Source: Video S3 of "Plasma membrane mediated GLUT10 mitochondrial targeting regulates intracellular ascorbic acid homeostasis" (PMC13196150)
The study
GLUT10 transports dehydroascorbic acid, the oxidised form of vitamin C. The authors use live imaging and biochemistry in cultured cells to study where GLUT10 is located and how it travels, with and without oxidative stress.

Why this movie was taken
It is the short-interval live confocal imaging of GLUT10 under oxidative stress. Rat aortic smooth muscle cells (A10) co-express GLUT10/GFP (green) and Mito/dsRed (shown red), dsRed carrying a mitochondrial targeting sequence, which marks mitochondria. Cells were treated with 100 µM H2O2. Single merged panel. The caption states one image per 1 s for 171 s, but the printed clock runs from 0:00:00 to 0:14:57; which is right is unsure. Scale bar 15 µm. A colour bar labelled Time is at lower right.

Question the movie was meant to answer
How is the GLUT10/GFP signal distributed in the cell, does it move, and how does it relate to the mitochondria over time?

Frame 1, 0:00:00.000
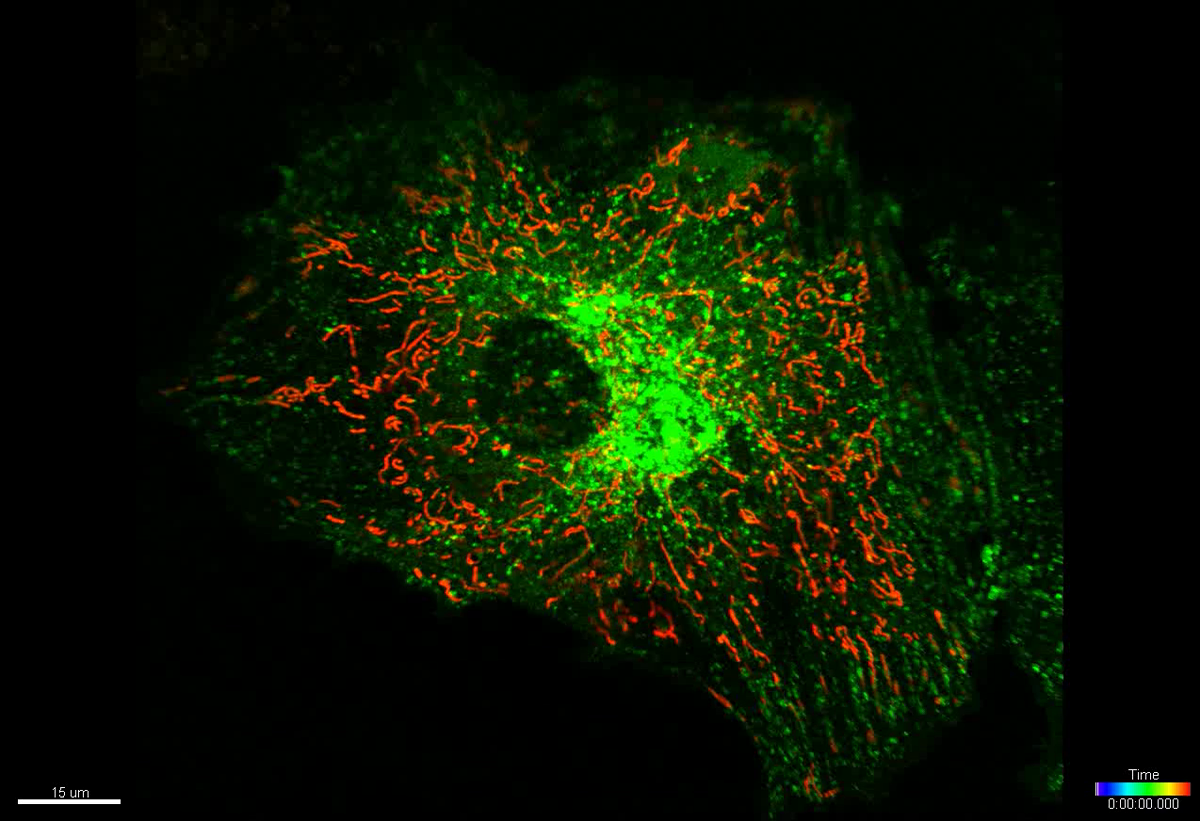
This aortic smooth muscle cell sorts GLUT10 through its internal membranes while a separate network of mitochondria handles respiration. Peroxide oxidises ascorbate to dehydroascorbic acid, the form GLUT10 carries. Once across a membrane, it can be reduced back to vitamin C, so the transporter's location decides which compartment is resupplied. Other work disagrees on where that is: ER in human fibroblasts, mitochondria in smooth muscle and adipocytes, and Golgi in an adipocyte line but not in A10 cells like this one [PMC5578206]. The movie asks whether GLUT10 travels in carriers and whether these meet mitochondria.

At this first time point, GLUT10/GFP is concentrated in a dense mass against one side of the nucleus. It could be densely packed ER, Golgi or pericentriolar endosomes; no marker tells them apart. Hundreds of GLUT10 puncta, probably vesicles or endosomes, extend to the cell edge, and some line up in rows in the stretched margin, as if along cytoskeletal fibres. Mito/dsRed shows mostly separate short rods and curved tubules, several radiating from the juxtanuclear region as they would on microtubules. The network is not collapsed or uniformly rounded.

Most GLUT10 puncta lie between or beside mitochondria, with only scattered overlap. The saturated mass hides any overlap within it, and a single image cannot distinguish contact from chance proximity or show what peroxide has changed.

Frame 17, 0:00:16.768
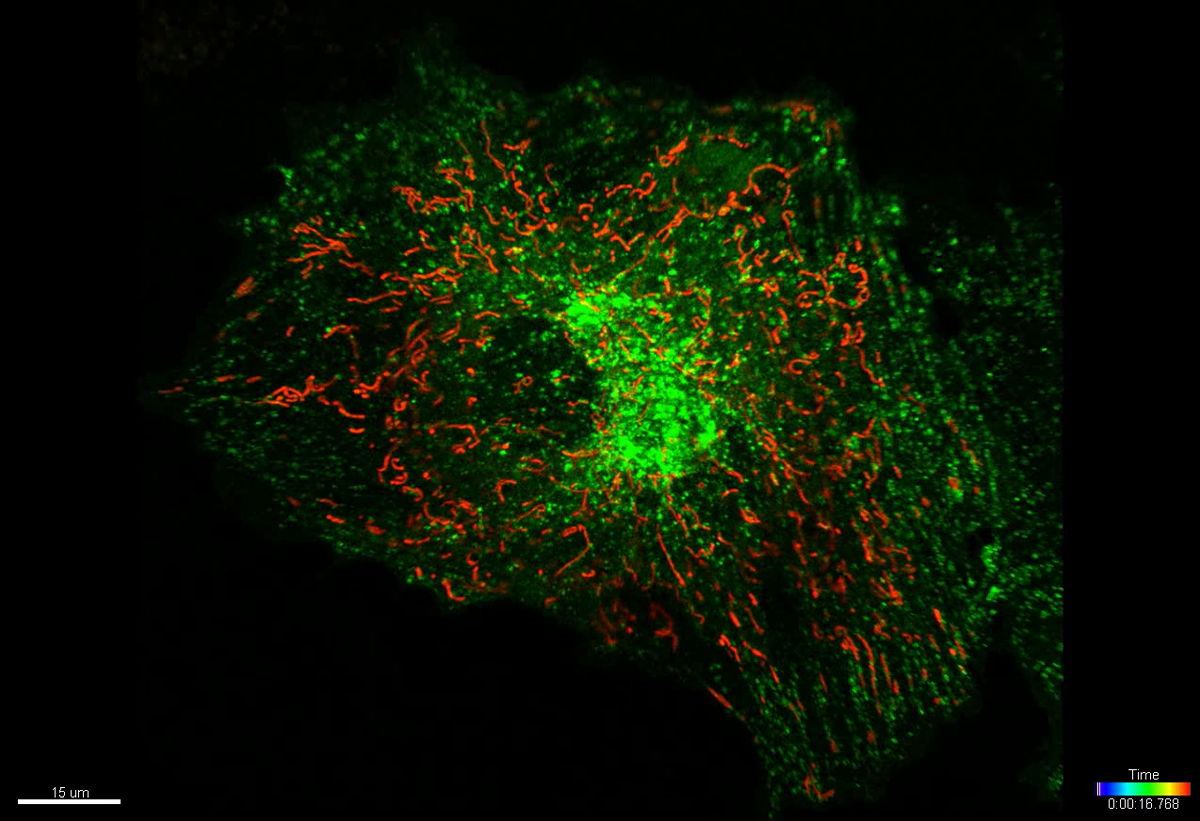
The cell keeps its basic layout over these seconds: GLUT10 stays concentrated beside the nucleus and the mitochondria remain separate rods and curved tubules. For roughly the first 12 s, most recognisable mitochondria hold their shape and place, including a small ring in the nuclear area, so there is no sign of rapid peroxide-driven fragmentation or collapse.

GLUT10 then appears to shift outward, with the juxtanuclear mass dimmer and puncta sharper and more numerous at the margin. Focus probably moved toward the substrate, because the neighbouring cell's puncta sharpen at the same time and more puncta fill the nuclear shadow. Vesicles carried by motors, typically at about 1 µm/s, could not repopulate both cells' margins together in about 4 s.

The lower plane reveals a large pool of small GLUT10 structures, probably vesicles or endosomes, near the basal membrane. They still lie mostly beside mitochondria, and no individual carrier can be followed to one securely.

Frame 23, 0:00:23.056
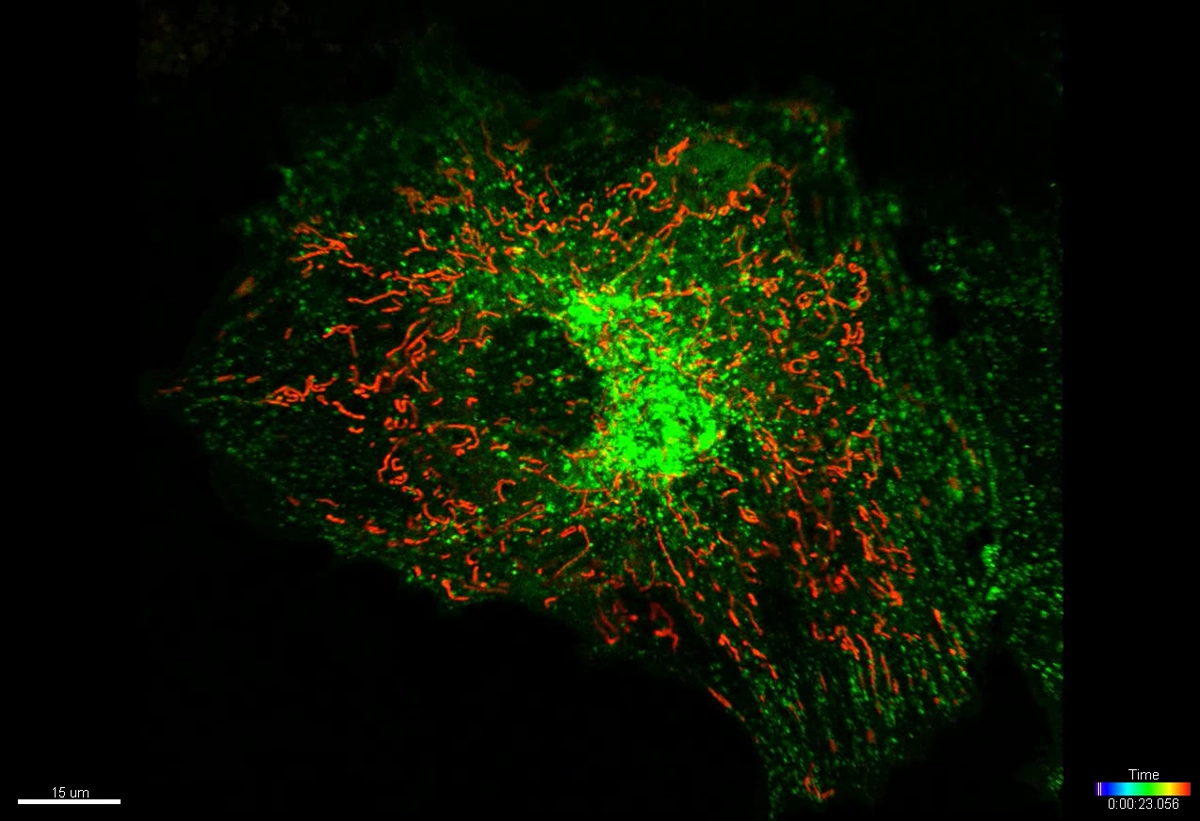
The cell keeps GLUT10 in its existing compartments over these six seconds. The juxtanuclear mass brightens again while puncta in both this cell's margin and its neighbour's blur, reversing the earlier apparent outward shift, mostly within the last 4 s. Such a quick, coordinated reversal supports a focus change over vesicle traffic. It also suggests depth layering: the thick, probably Golgi-endosomal mass extends higher in the cell, while many peripheral puncta lie near the substrate. Puncta thin out across the nuclear shadow, so many seen there before probably lay beneath the nucleus.

Mitochondria look brighter around the cell centre but keep recognisable shapes, including the small ring in the nuclear shadow, so the gain need not mean growth or fusion. One GLUT10 spot beside the juxtanuclear mass overlaps a mitochondrion throughout. That fits lasting proximity better than a brief crossing, but at this resolution it shows neither membrane contact nor transfer. Most puncta still lie between mitochondria, with no clear peroxide-driven recruitment.

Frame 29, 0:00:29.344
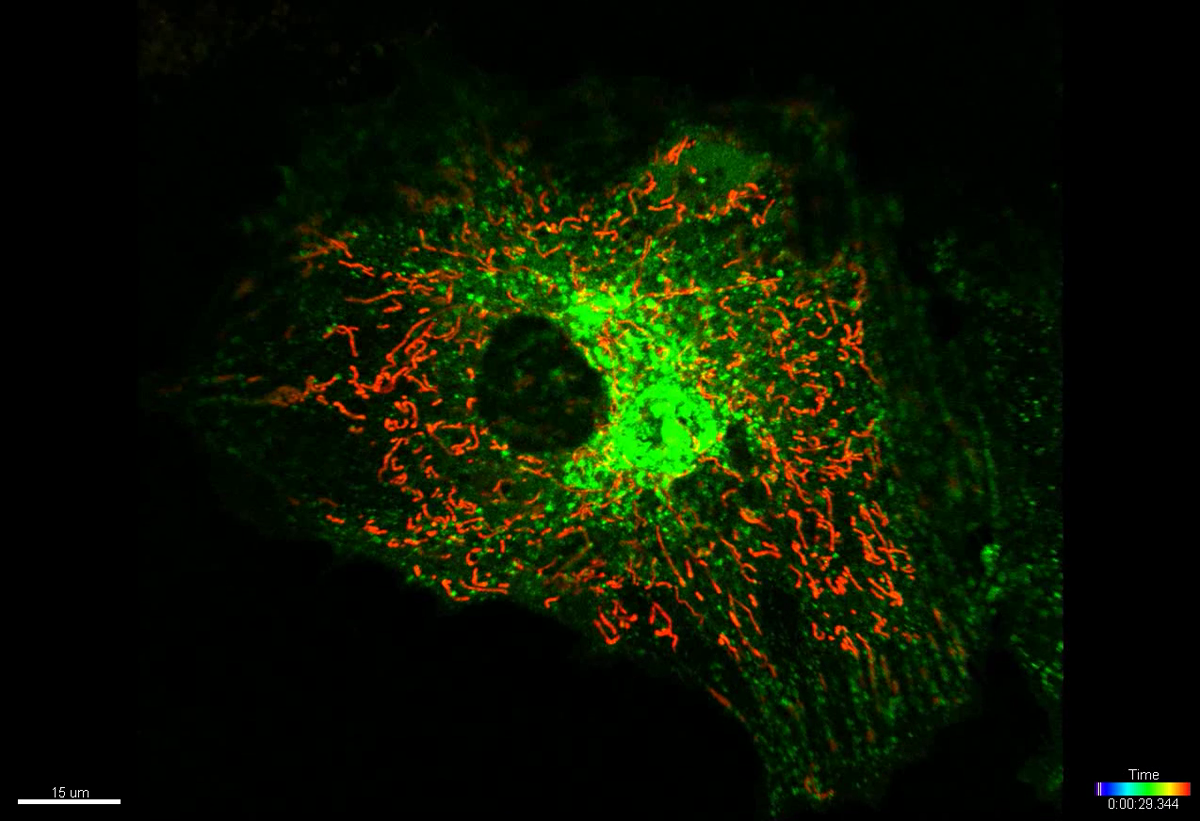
The cell most likely keeps GLUT10 and its mitochondria where they were, as the focus rises through the cell body, mainly over the first 4 s. The nucleus now excludes GLUT10 as a sharp, dark oval, while the small mitochondrial ring and puncta in its shadow fade to a blur, supporting their position beneath it. Puncta at this cell's margin and in its neighbour dim together, as expected for thin regions near the substrate, not for GLUT10 drawn inward.

At this height, the juxtanuclear mass resolves into a rounded cluster about 12 µm across, against a nucleus of nearly 20 µm. Packed membranes form its rim, and inside the rim a very bright core about 1.5 µm wide sits beside darker pockets. Golgi and recycling endosomes gathered around the centrosome could look like this, and so could ER folded by the overexpressed transporter. Mitochondria crowd its border and more overlap appears there, but stacked organelles and bright GFP could produce this without recruitment. Beyond it, recognisable rods and hooks keep their shapes, and GLUT10 remains mostly punctate between them, so peroxide has caused no evident fragmentation or mitochondrial transfer.

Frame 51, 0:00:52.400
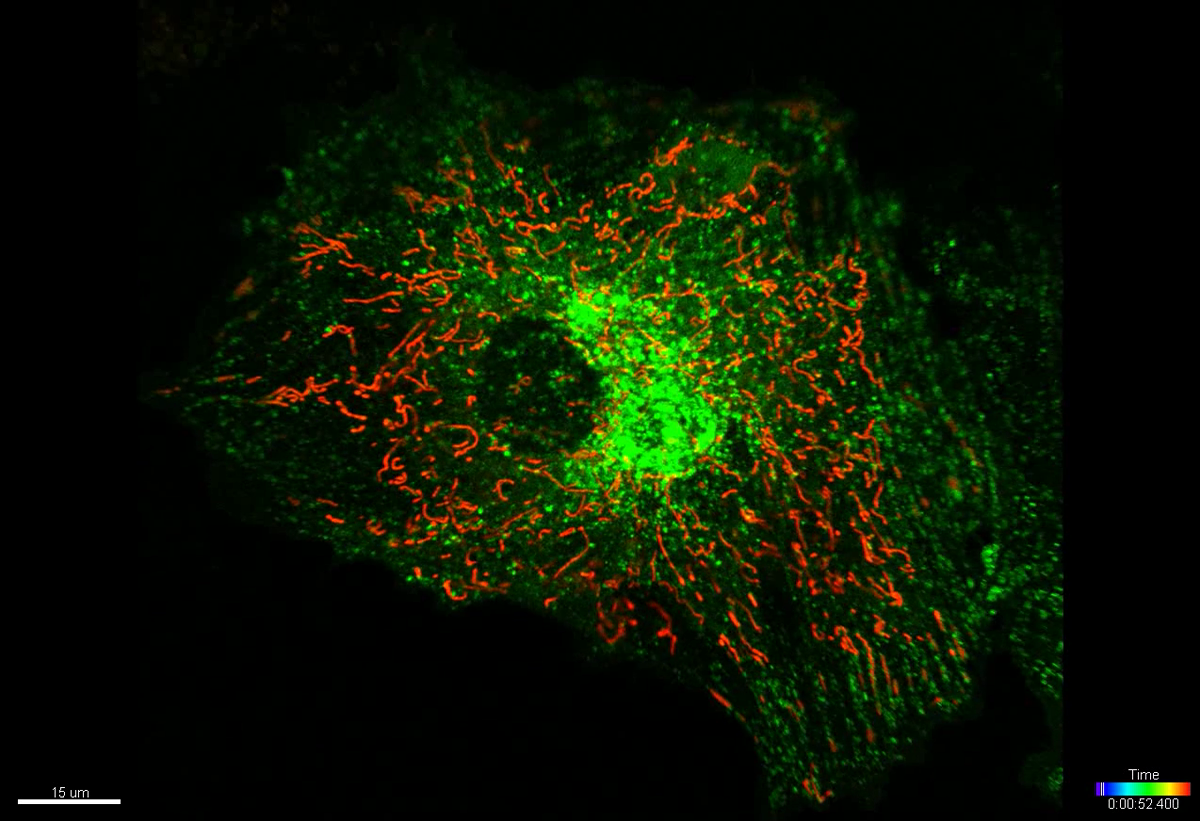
The cell mostly holds its GLUT10 and mitochondria in place for another 23 s of peroxide. For about 19 s the juxtanuclear cluster keeps its outline against the nucleus, and most recognisable mitochondria keep their rod and hook shapes. In the last 4 s the cluster dims into separate grains while puncta sharpen in the margin, in the neighbour and across the nuclear shadow. This pattern fits focus returning to the basal layer rather than GLUT10 being released. The small mitochondrial ring under the nucleus reappears, so it has probably survived intact since the start.

Overlap around the cluster falls as the plane drops, which favours stacked organelles over recruitment for the extra overlap seen earlier. In the stretched margin, mitochondrial rods now lie parallel to the rows of GLUT10 puncta. Both are probably guided by the same cytoskeletal alignment, perhaps microtubules running alongside stress fibres. Sharing such tracks could bring them close without docking. Small GLUT10 puncta near the cluster do change position, but none can be followed securely to a mitochondrion.

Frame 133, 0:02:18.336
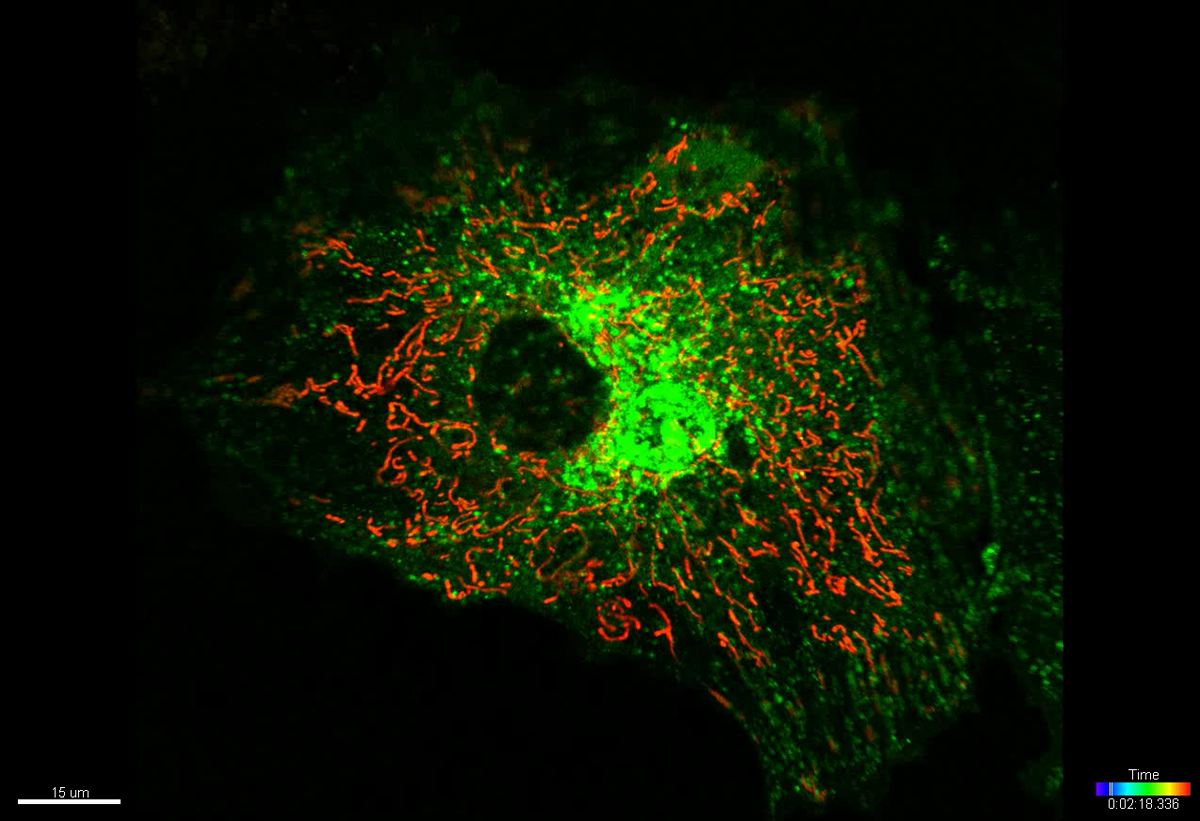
The cell shows no lasting redistribution of GLUT10 over these 86 s, although a steadily motor-driven carrier, typically moving at about 1 µm/s, could have crossed from the juxtanuclear cluster to the margin. The cluster keeps its rounded shape and bright core, so probably traffic in and out is balanced, or most puncta move only short distances.

The cluster and nuclear outline sharpen, soften at about 1 min 50 s, then sharpen again, while puncta in the margin and the neighbour change the opposite way. That reversal marks focus moving through the layers. Overlap with mitochondria around the cluster rises and falls with it, strengthening stacking over recruitment as the explanation.

Many mitochondria remain recognisable, including a hook beside the nucleus and a coil at the lower cell edge, with no evident fragmentation. Tubules below the cluster now form a clearer loop, but bending and refocusing cannot be separated. A rounded gap beside the cluster excludes both markers, perhaps a vacuole.

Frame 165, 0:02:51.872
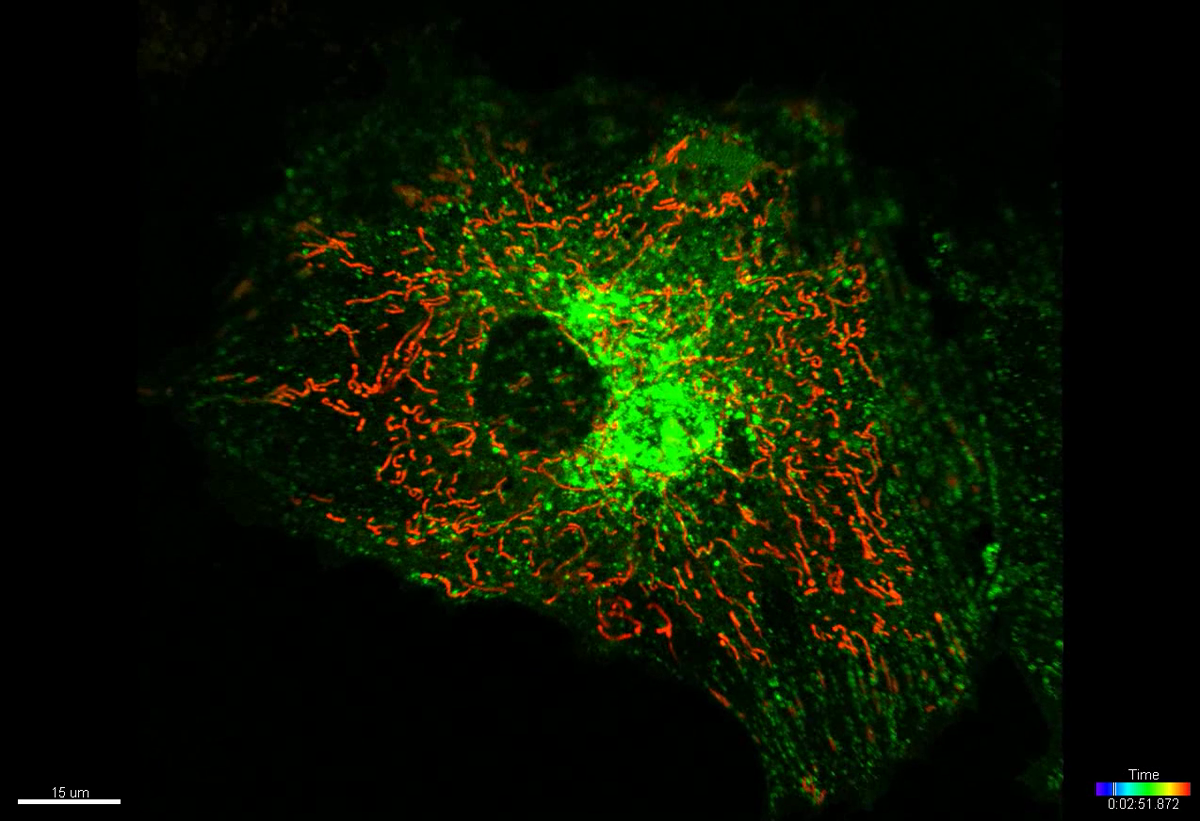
The cell holds its GLUT10 and mitochondria largely in place over these 34 s, with no visible net export from the juxtanuclear cluster and no sign of mitochondria breaking up. The cluster softens slightly while mitochondria and puncta under the nucleus and in the stretched margin become a little clearer. A modest drop in focus explains this better than GLUT10 spreading outward.

Tubules below the cluster keep their loop, and the coil at the cell edge persists, so the loop is probably a stable mitochondrial arrangement. The gap beside the cluster also stays, still excluding both markers, as a vacuole or lipid droplet would. Mitochondria thread between the cluster and its smaller GLUT10-rich lobe along the nucleus without becoming uniformly GLUT10-positive.

Across the cell from the stretched margin, GLUT10 also forms a smooth, persistent patch bordered by mitochondria, perhaps ER or folded surface membrane. Most small puncta only jitter, but near 2:37 one among the mitochondria facing the neighbour runs about 2.7 µm outward in 10 s, probably carried by a motor. It is not seen to stop at a mitochondrion.

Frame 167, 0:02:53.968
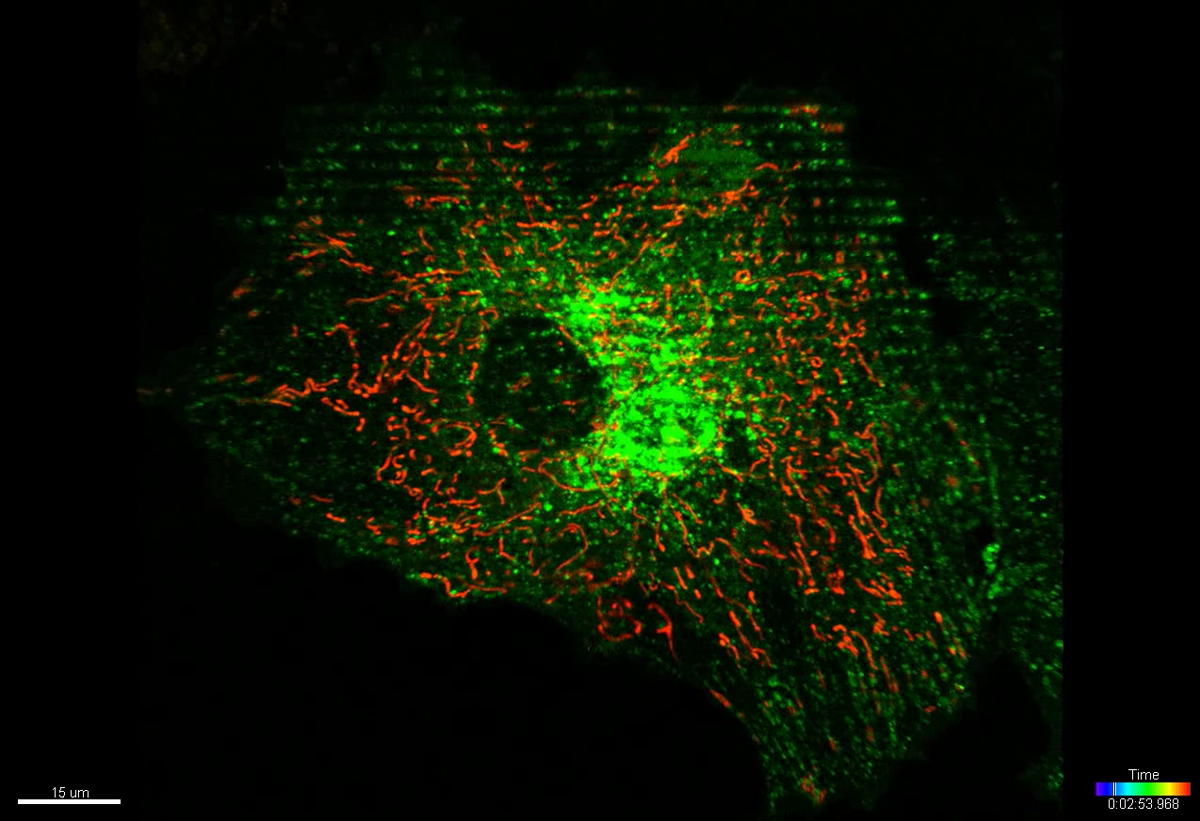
The cell has probably changed very little in these 2 s. The parallel rows of GLUT10 puncta at the margin beyond the smooth patch are not cytoskeletal tracks or organised trafficking. They run straight along the scan direction, cross into the neighbour and fade line by line, as a decaying vibration or focus oscillation would produce. The same rows flashed up briefly near 1:47.

Within the bright bands, puncta and mitochondria that were blurred at this margin become sharp. This directly supports the earlier view that GLUT10 vesicles already lie in thin cytoplasm near the substrate. Mitochondria there look chopped into shorter pieces, but the bands cut across them, so this is not evidence of fission.

Several small mitochondrial rings now show beyond the juxtanuclear cluster. Oxidative stress can produce such rings in other cells, but 2 s and a shifted plane make exposure of existing ones more likely. Away from the banding, the cluster, adjacent gap, tubule loop and edge coil persist, with no visible GLUT10 transfer to mitochondria.

